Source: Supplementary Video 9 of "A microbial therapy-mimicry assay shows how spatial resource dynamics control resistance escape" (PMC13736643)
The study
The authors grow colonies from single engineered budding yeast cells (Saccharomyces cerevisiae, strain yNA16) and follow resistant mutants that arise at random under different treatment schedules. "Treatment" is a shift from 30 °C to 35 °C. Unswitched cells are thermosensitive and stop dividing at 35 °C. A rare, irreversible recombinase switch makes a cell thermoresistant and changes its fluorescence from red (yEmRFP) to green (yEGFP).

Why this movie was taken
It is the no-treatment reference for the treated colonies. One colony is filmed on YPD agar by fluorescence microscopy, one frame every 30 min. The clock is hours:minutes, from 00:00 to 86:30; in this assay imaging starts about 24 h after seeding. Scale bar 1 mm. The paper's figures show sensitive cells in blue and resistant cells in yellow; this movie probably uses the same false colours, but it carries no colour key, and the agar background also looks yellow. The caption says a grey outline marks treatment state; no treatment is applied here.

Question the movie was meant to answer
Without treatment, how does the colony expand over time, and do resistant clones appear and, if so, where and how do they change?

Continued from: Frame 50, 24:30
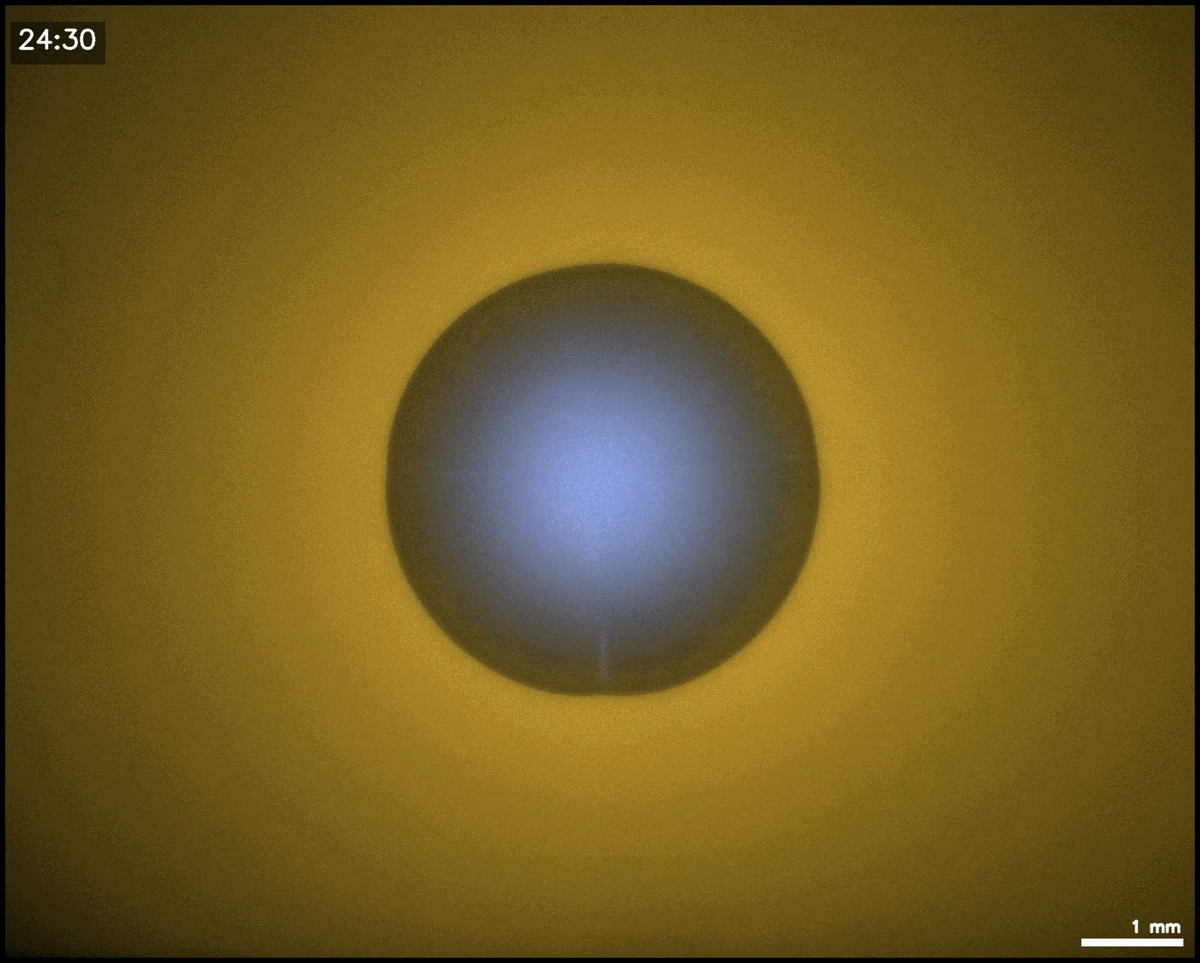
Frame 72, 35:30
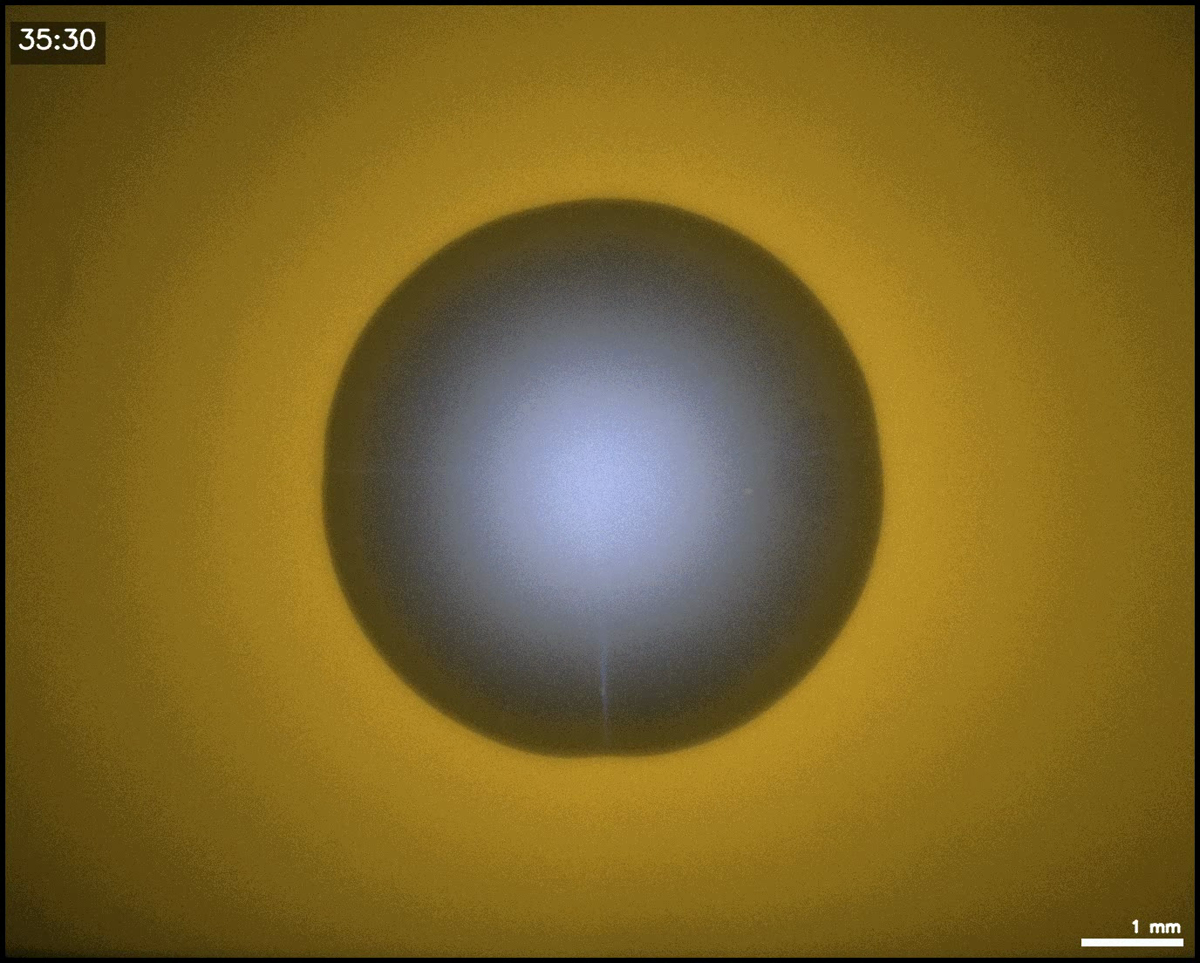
Rim budding still drives the spread: the radius grows from 2.14 to 2.78 mm at a nearly steady 58 µm/h, so nutrient limits have barely slowed the edge.

A compact speck, rich in the resistant-type signal, emerges at about 25:30–26:30, some 1.45 mm from the centre and already about 0.8 mm behind the rim. It stays there while the front moves on to 1.3 mm beyond it. It is the first candidate switched clone. The front passed that radius near clock 13, so a lineage that switched behind the front, or soon lost its place there, would be trapped among slowly dividing neighbours. That fits its lack of visible expansion, though debris remains possible.

The smoothly paling centre is probably thickening, ageing cells adding autofluorescence, or channel overlap; scattered switching would look patchy.

The main streak keeps its inner part in place and lengthens outward without widening, while the rim at its end falls from about 30 to nearly 50 µm behind its neighbours. This strengthens the case for a narrow, slower-growing lineage of brighter sensitive cells, although a persistent crease could look similar.

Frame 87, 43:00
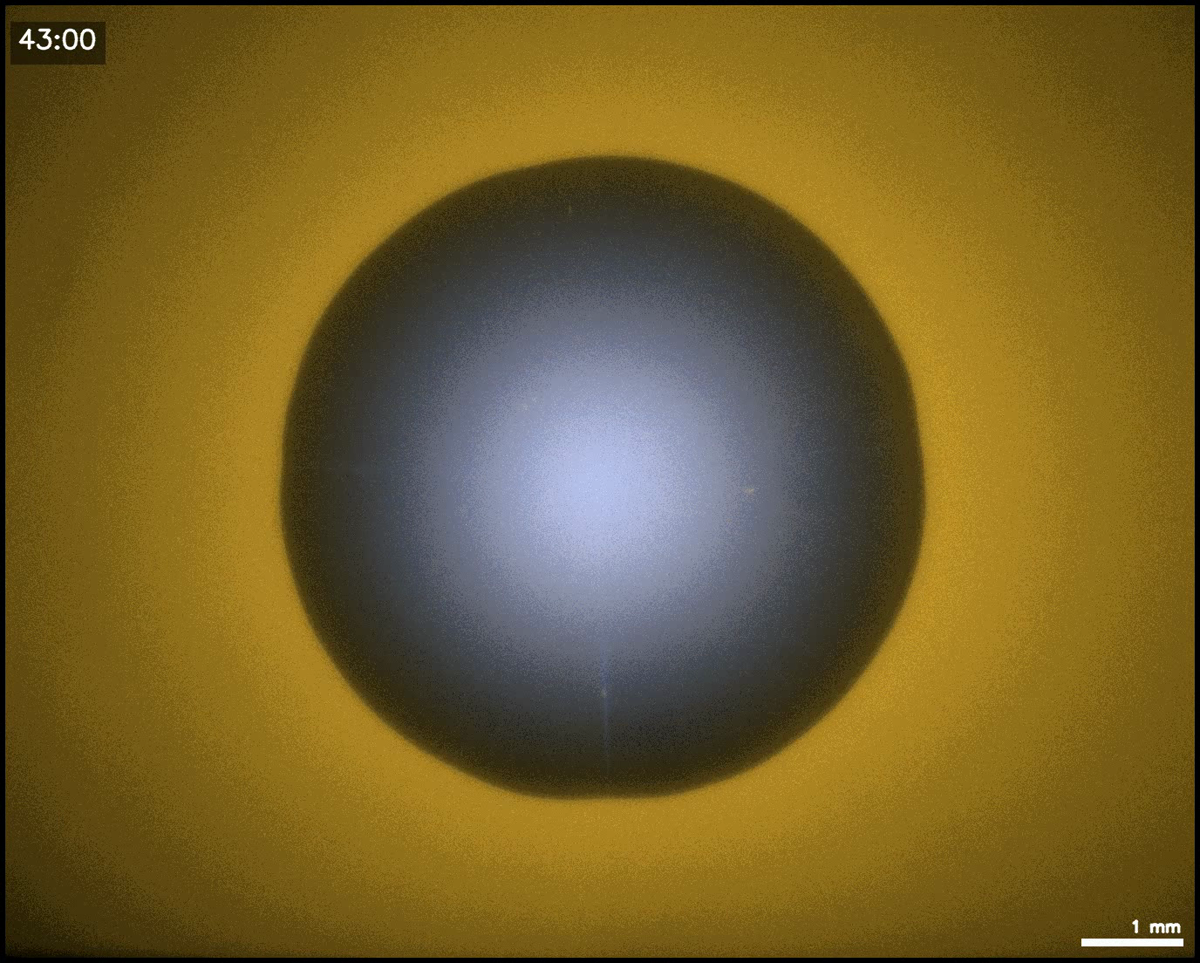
Sensitive cells at the rim still drive the spread, so the space ahead of the colony is being filled before any resistant cells inside can reach it. The radius grows from 2.78 to 3.20 mm at a steady 55 µm/h, barely slower than before.

The candidate switched clone stays about 1.45 mm from the centre and becomes clearer, with slight elongation, while the agar does not brighten to match. Continued yEGFP accumulation and a few local divisions could explain this. Fluorescent debris is less likely but not excluded.

Two more tiny candidates carry the resistant-type signal. One becomes distinct within the main streak from about 35:30, 2.1 mm out and well behind the rim. A fainter one appears near the opposite rim from about 38:30, nearly 2.7 mm out and only about 0.3 mm behind the front. The front passed those radii near clocks 24 and 34, and neither candidate has widened into a sector. The first probably switched behind the front; the second may have begun at the growing edge and lost its place, hemmed in by living neighbours. The spot in the streak stays more than 1 mm behind the still-flattened rim, so it cannot itself be holding that rim back.

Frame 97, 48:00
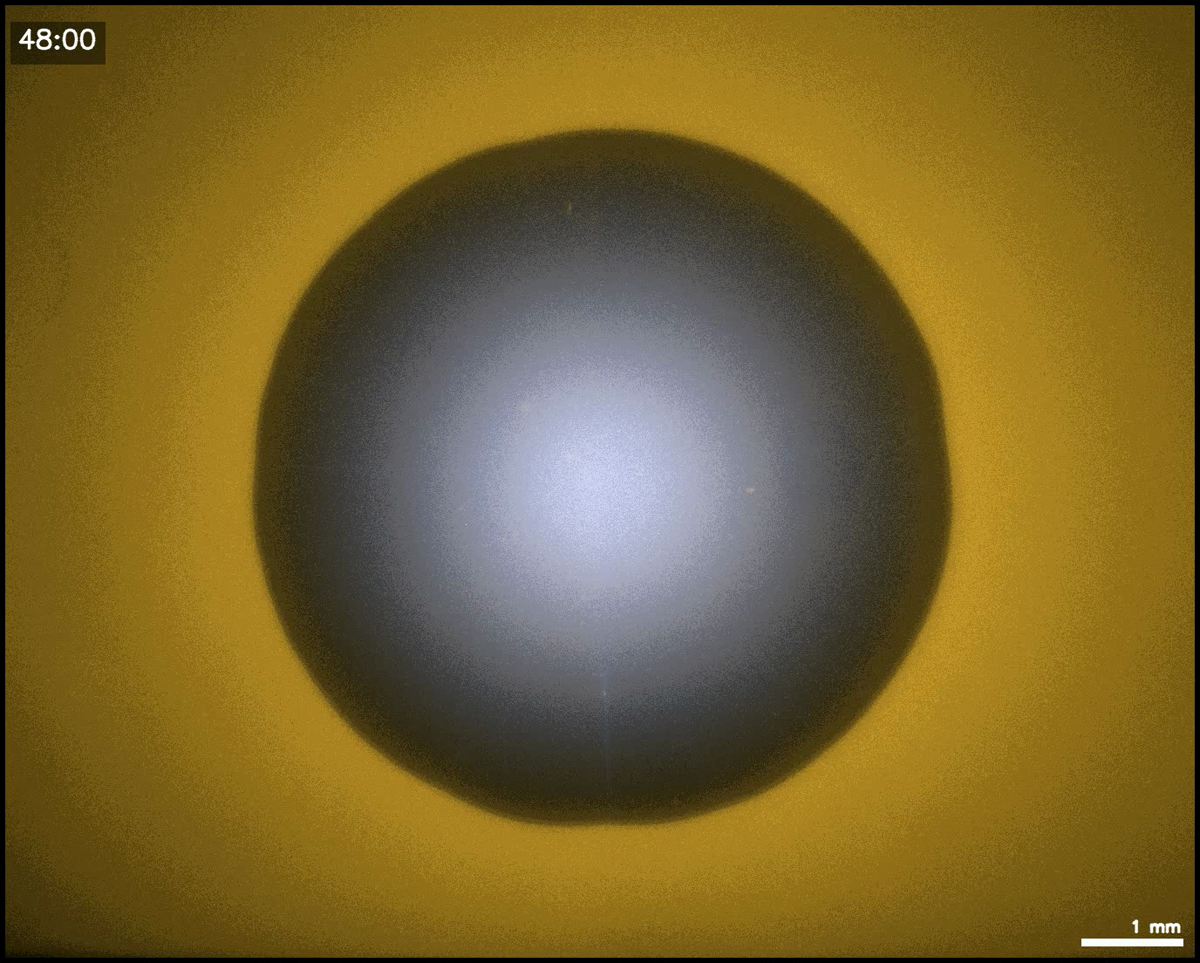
Rim cells keep budding outward while any resistant cells stay where they were left. The radius grows from 3.20 to 3.47 mm, about 53 µm/h, with little further slowing, so nutrients still reach the front. Area rises by only about 18% in five hours.

The main candidate clone stays about 1.45 mm from the centre without clear enlargement. The candidates in the streak and near the opposite rim also keep their places to within a few cell widths. The latter is now clearer but about 0.75 mm behind the front, up from about 0.5 mm, as expected for trapped cells. Since no heat has halted the sensitive cells, they probably keep open agar out of the clones' reach, and resistance brings no visible benefit.

The colony pales in two sudden steps because the resistant-type signal rises; the presumed yEmRFP signal does not fall. Abrupt, colony-wide steps favour a display or exposure shift over widespread switching. The rim is gently lobed, with shallow flattened stretches besides the one at the streak, so small local differences in front growth are probably persisting.

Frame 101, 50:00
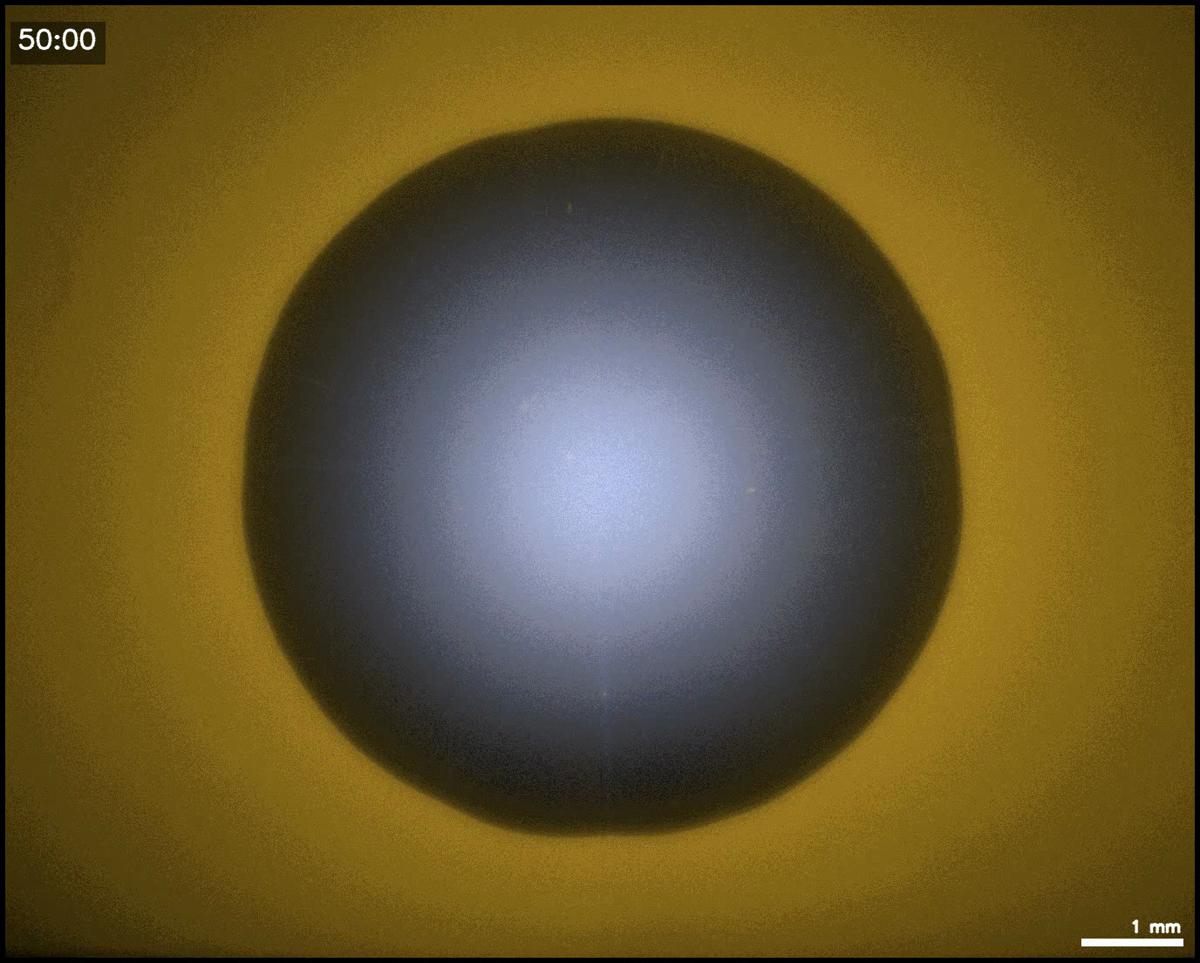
Budding at the rim keeps the colony expanding at almost the same pace: its radius grows from about 3.47 to 3.57 mm, or roughly 54 µm/h, and no new resistant sector is distinguishable. Area rises only about 6% over more than one expected doubling time, consistent with a thin growing edge carrying the spread.

All three candidate switched clones stay where they were, about 1.45, 2.1 and 2.7 mm from the centre, and none visibly enlarges. The outermost now lies nearly 0.9 mm behind the front, so it is probably being left farther from fresh agar by sensitive cells that are still dividing. The candidates look weaker now, but the resistant-type signal rises and falls across colony and agar together, so this is not evidence that resistant cells were lost.

The shallow flattened stretches of rim persist, including the one at the streak, which still lags by about 50 µm. Past local delays are therefore carried outward without being quickly smoothed away.

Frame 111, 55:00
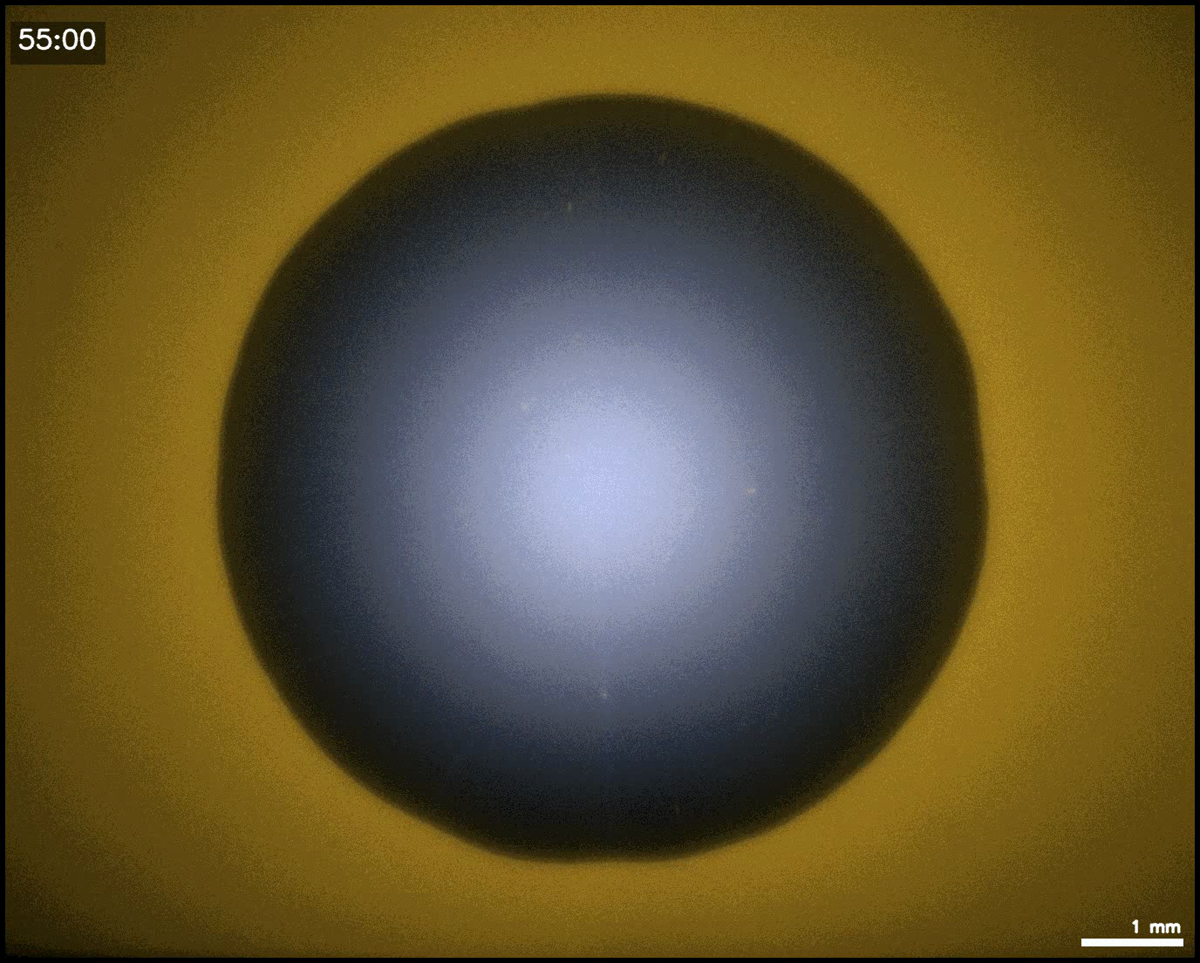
Sensitive cells budding at the rim still carry the expansion. The radius grows from about 3.57 to 3.82 mm, or nearly 50 µm/h, slightly slower than before, and area rises about 14%. Nutrients therefore still reach the front, even though most of the colony no longer adds to its spread.

The three candidate switched clones keep their distances from the centre without clear enlargement, and the outermost of them now lies about 1.1 mm behind the front. Two new, faint candidates become discernible. The fourth lies on the same side as the third, about 3.25 mm out. The fifth, on the streak's side, is about 3.3 mm out and becomes clear by about 51:30–52:00, when it is only 0.3 mm behind the front. By 55:00 both are about 0.5–0.6 mm behind it. The front passed those radii near clocks 44 and 45. If they are real, switched cells keep arising near the rim as the colony grows, only to be stranded. The delay of several hours probably reflects the time needed to build up enough yEGFP and descendants to be seen through the haze at the rim; particles or uneven expression remain possible.

The rim keeps its shallow lobes, and none carries a resistant sector.

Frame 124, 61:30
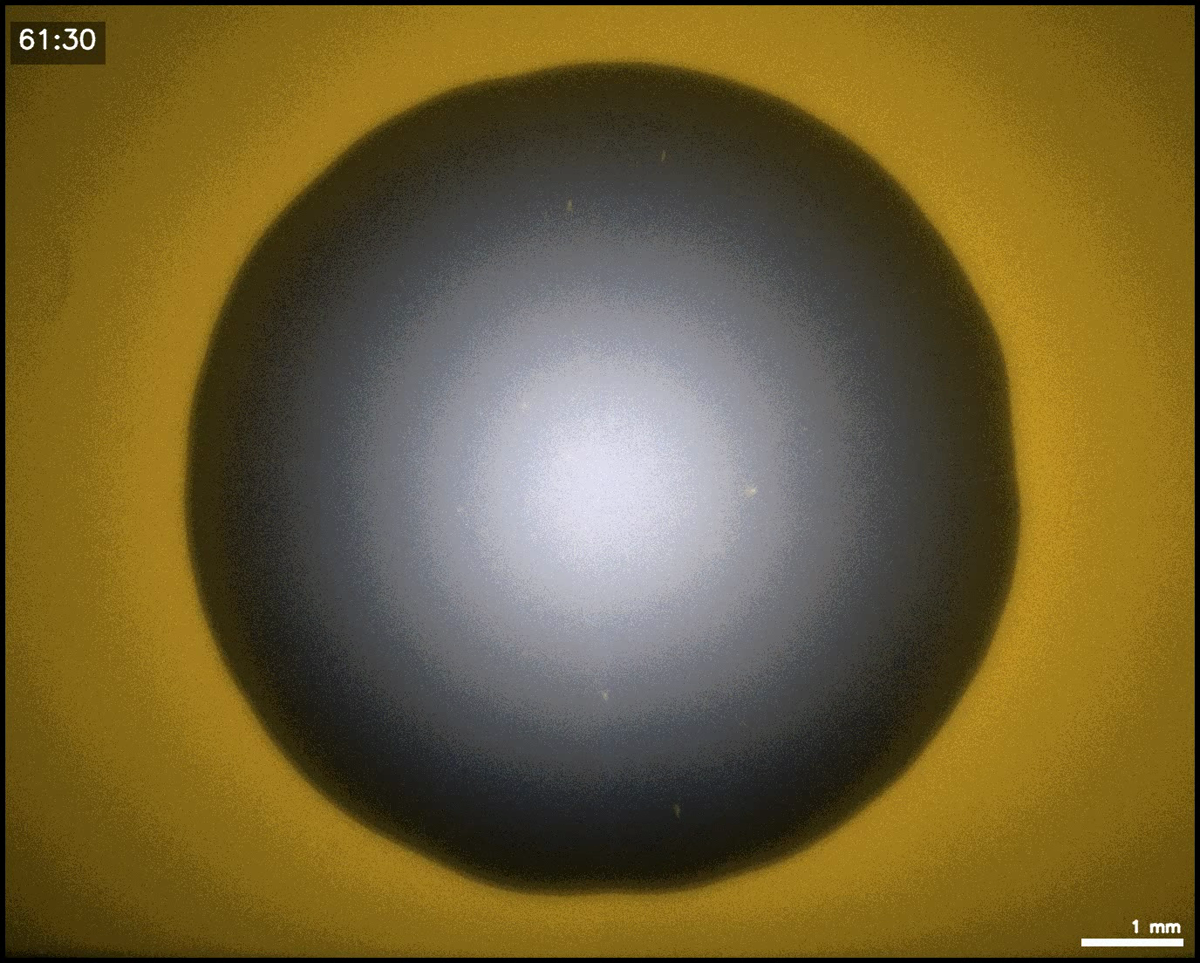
Switched lineages become more distinct behind the front, while sensitive rim cells carry the spread past them. The radius grows from about 3.82 to 4.14 mm, still close to 50 µm/h, so nutrients have not visibly become limiting at the edge.

The fourth and fifth candidate clones, about 3.25 and 3.35 mm from the centre, sharpen together, which strengthens the case that both are real. They are now about 0.8–0.9 mm behind the front. The outer candidates are short marks, about 0.1 mm long and aligned along the radius. Debris should not align this way, so this favours lineages that kept pace with the front for perhaps two hours before neighbours displaced them. Cre-switched yeast colonies in other work behave the same way: clonal patches grow with the frontier until they lose contact and are trapped as bubbles (PMC5059437). The marks' growing strength probably reflects yEGFP build-up and a few local divisions, although brighter display helps.

The older candidates keep their places, and none forms a widening sector, so resistance still shows no benefit without heat. The streak's trail of sensitive signal fades into the brightening dome, probably because thickening neighbours mask it, leaving mainly the candidate spot within it.

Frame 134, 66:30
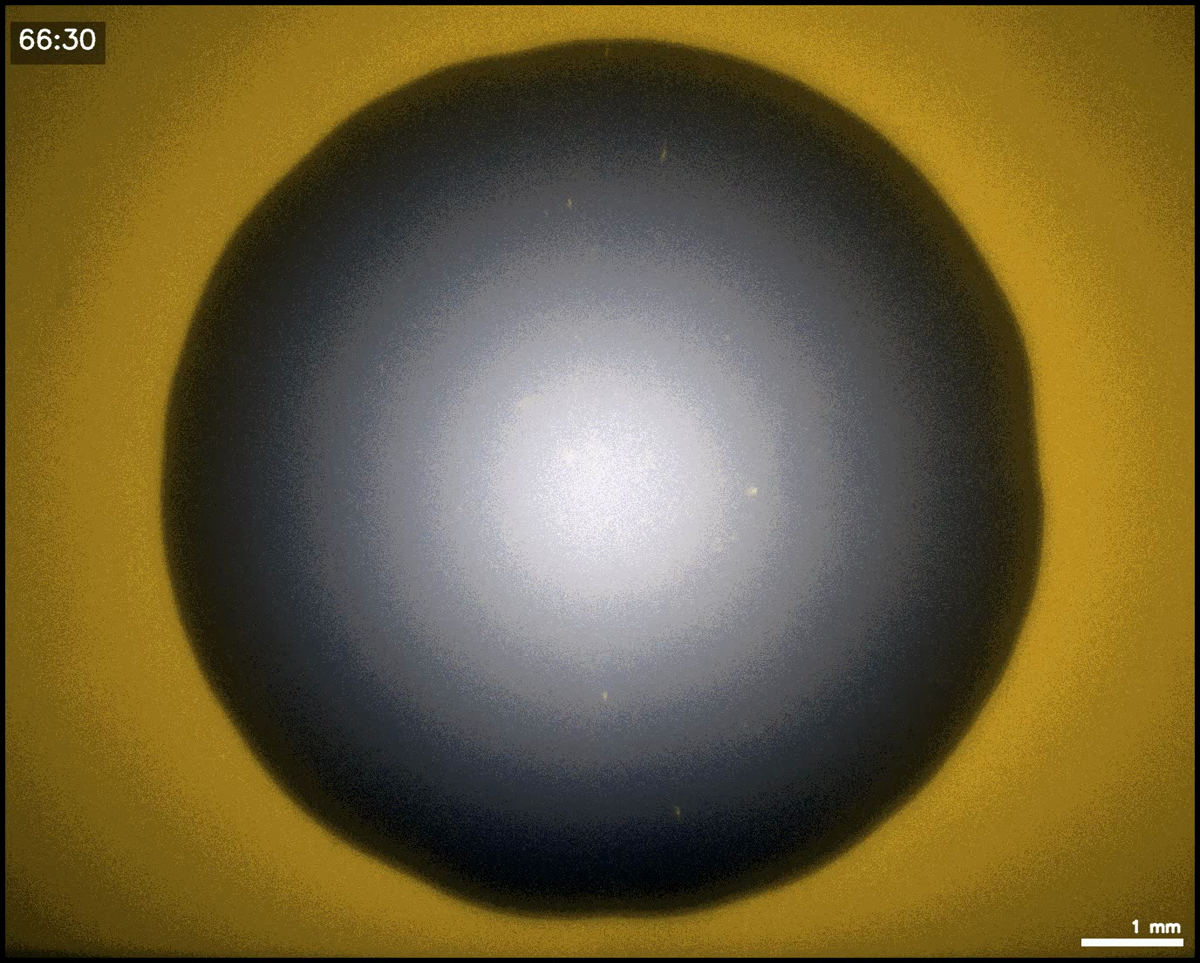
Sensitive rim cells still carry the expansion. The radius grows from about 4.14 to 4.37 mm, roughly 45 µm/h, so the edge is slowing only gradually as nutrients become shared with a larger colony. Area rises about 11% in five hours, so the spread still comes from a thin growing margin.

A sixth, faint candidate clone shows at the edge opposite the streak from about 65:30, some 4.2 mm from the centre and only 0.1 mm behind the front. None of the earlier candidates was clear so close to the front, so this one is probably still within the growing band and its descendants could yet reach open agar. It persists over several successive frames, which argues against noise, though a particle remains possible; following it should show whether it widens or is stranded.

The five earlier candidates keep their distances to within a few cell widths, without clear enlargement, and the outermost pair now lies 1.0–1.1 mm behind the front. The centre pales in step with the fluctuating resistant-type signal on the agar, so that is not evidence of widespread switching.

